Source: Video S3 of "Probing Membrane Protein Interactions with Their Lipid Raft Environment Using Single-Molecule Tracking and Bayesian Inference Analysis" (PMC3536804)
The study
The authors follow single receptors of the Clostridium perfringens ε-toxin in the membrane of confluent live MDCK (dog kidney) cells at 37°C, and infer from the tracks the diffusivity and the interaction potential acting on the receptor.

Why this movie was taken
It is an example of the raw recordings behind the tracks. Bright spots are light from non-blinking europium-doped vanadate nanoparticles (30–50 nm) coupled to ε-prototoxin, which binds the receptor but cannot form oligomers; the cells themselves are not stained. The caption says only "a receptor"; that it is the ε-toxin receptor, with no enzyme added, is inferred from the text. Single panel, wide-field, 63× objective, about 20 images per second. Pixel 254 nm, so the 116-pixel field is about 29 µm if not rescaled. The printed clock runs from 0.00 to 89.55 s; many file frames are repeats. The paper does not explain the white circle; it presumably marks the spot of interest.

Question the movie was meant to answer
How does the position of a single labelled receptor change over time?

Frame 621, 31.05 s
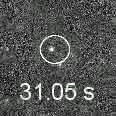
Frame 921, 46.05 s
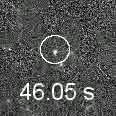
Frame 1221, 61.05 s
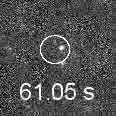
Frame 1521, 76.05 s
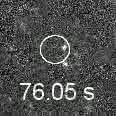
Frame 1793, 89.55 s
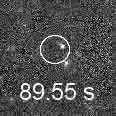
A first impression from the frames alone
One abrupt, one-way hop of about 1.5 µm followed by immediate recapture. The receptor lies in its old patch at 51.15 s and at a new site by 53.70 s. The notes place the crossing just after 53 s, in about 0.45 s and three steps the same way. The old site is then empty, the receptor never returns, and no other label jumps. From the notes, free diffusion at 0.1–0.25 µm²/s would typically cover only 0.4–0.7 µm in that time. A single static spring-like well does not describe this. Inference: either membrane between domains has much lower friction, or the receptor was pulled (actin coupling, or drag on the particle). A rare fast stretch of ordinary diffusion is not excluded, because there is only one event.

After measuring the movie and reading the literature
Receptor hop between patches, as authors captioned
One tagged toxin receptor jumped about 1.5 micrometres to a new patch in under half a second; the authors announce this hop in the caption, and its speed is on the fast side but within what ordinary diffusion at this receptor's own rate can give.

What could not be tested comes first. The cause of the hop is open: there is one event in one receptor, the file was available only at one image per 0.15 s, and no perturbation movie shows raw tracks.

The observation itself is real. The circled receptor keeps to one slowly wandering patch for 53 s, then between 52.95 and 53.40 s crosses 1.53 µm to the right in three displayed frames. Intermediate positions are visible, brightness is similar, the old site goes dark, and there is no return in 36 s. The surroundings shift half a pixel, as in the preceding control interval, so this is no stage jump. Slow rightward drift is shared with other labels; the vertical creep after the hop is not clearly shared with the nearest one.

The first reader found the speed hard to explain because free diffusion would typically cover less distance. But a hop is a selected success, and successful crossings are brief. I estimated the receptor's own in-patch diffusivity along the hop axis as about 0.25-0.4 µm²/s by matching to simulated confined motion, or 0.20-0.31 without blur correction. In two-well simulations in the plane, crossings of three frames or fewer make up 545 of 1549 hops at 0.2 and 1382 of 2341 at 0.3 µm²/s, almost always without a backward step.

Some measurements go the other way. A three-frame displacement as large as observed accompanies only 49 of 1549 hops at 0.2, 316 of 2341 at 0.3, and 0 of 1432 at 0.1. The paper's mean untreated diffusivity is about 0.065, far below mine, and the vertical axis after the hop allows 0.14-0.18. The patch also loosened before the hop (vertical spread 0.144 to 0.26 µm). So the hop is on the fast side, and lower friction between patches, which the authors report in another trajectory, remains possible at about 20%. A pull is neither needed nor excluded.

The finding is in the source paper. The Video S3 caption announces the hop at "55 s"; the clock shows about 53 s. The text reads such events as raft-to-raft transitions, and Figs 4, S20, S21 and S22 plot them, with wells up to about 2.2 µm apart. Only a crossing time for one event is added here, and it does not demand a new mechanism. Low interest.

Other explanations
1) Lower friction between domains, about 20%. For: authors report raised diffusivity in the gap in Fig. 4A; the strict displacement is only a 3-13% event at D of 0.2-0.3. Against: not required; one event of three steps. 2) Active pull by actin, about 5%. For: aligned steps. Against: published controls, cited in the text, exclude a cytoskeletal role in confinement, but not specifically in this hop; untested. 3) Flow drag on the particle, about 1%. Against: surroundings do not move. 4) Dissociation and rebinding or particle swap, about 3%. Against: intermediate positions with similar brightness; authors' argument on dissociation. 5) Stage jump or splice, under 1%.

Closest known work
PMC3536804 (source, opened): nearest; same movie and hop, interpreted as raft-to-raft. Left as new: only a crossing time for one event. PMC3869729 (opened in passages): same group and receptor, classification of confined motion, hopping named as a future extension. PMC9574923 (opened in passages): transition paths are brief and their apparent duration depends on time resolution; molecular folding, not membranes. PMC3352999 (the group's earlier raft and cytoskeleton paper): tried, not in the open collection. PMC4161299 (PTEN, "hopping", moves larger than lateral diffusion) and PMC12597221 (lipid compartments of 100-110 nm): search results only.

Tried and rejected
Stage jump or splice: rejected. Particle swap: not supported. Enlarged picture giving a wrong pixel size (noise correlation): no sign. Speed as impossible for diffusion (1D and 2D simulations; D calibration): true only for D of about 0.1 or below, which does not fit the hop axis here. Full-rate file and PMC3352999: unavailable. Against my reading: strict displacement measure 3-13% at D 0.2-0.3; 0/1432 at D = 0.1; paper mean D much lower; lowest D from the y-axis after the hop; y drift not shared with the nearest label; residual y spread grows from 0.144 µm (5-29 s) to 0.26 µm (33-53 s) before the hop, so the first patch is not stationary and a static two-well model is a simplification. Well shape and barrier were assumed, not fitted.

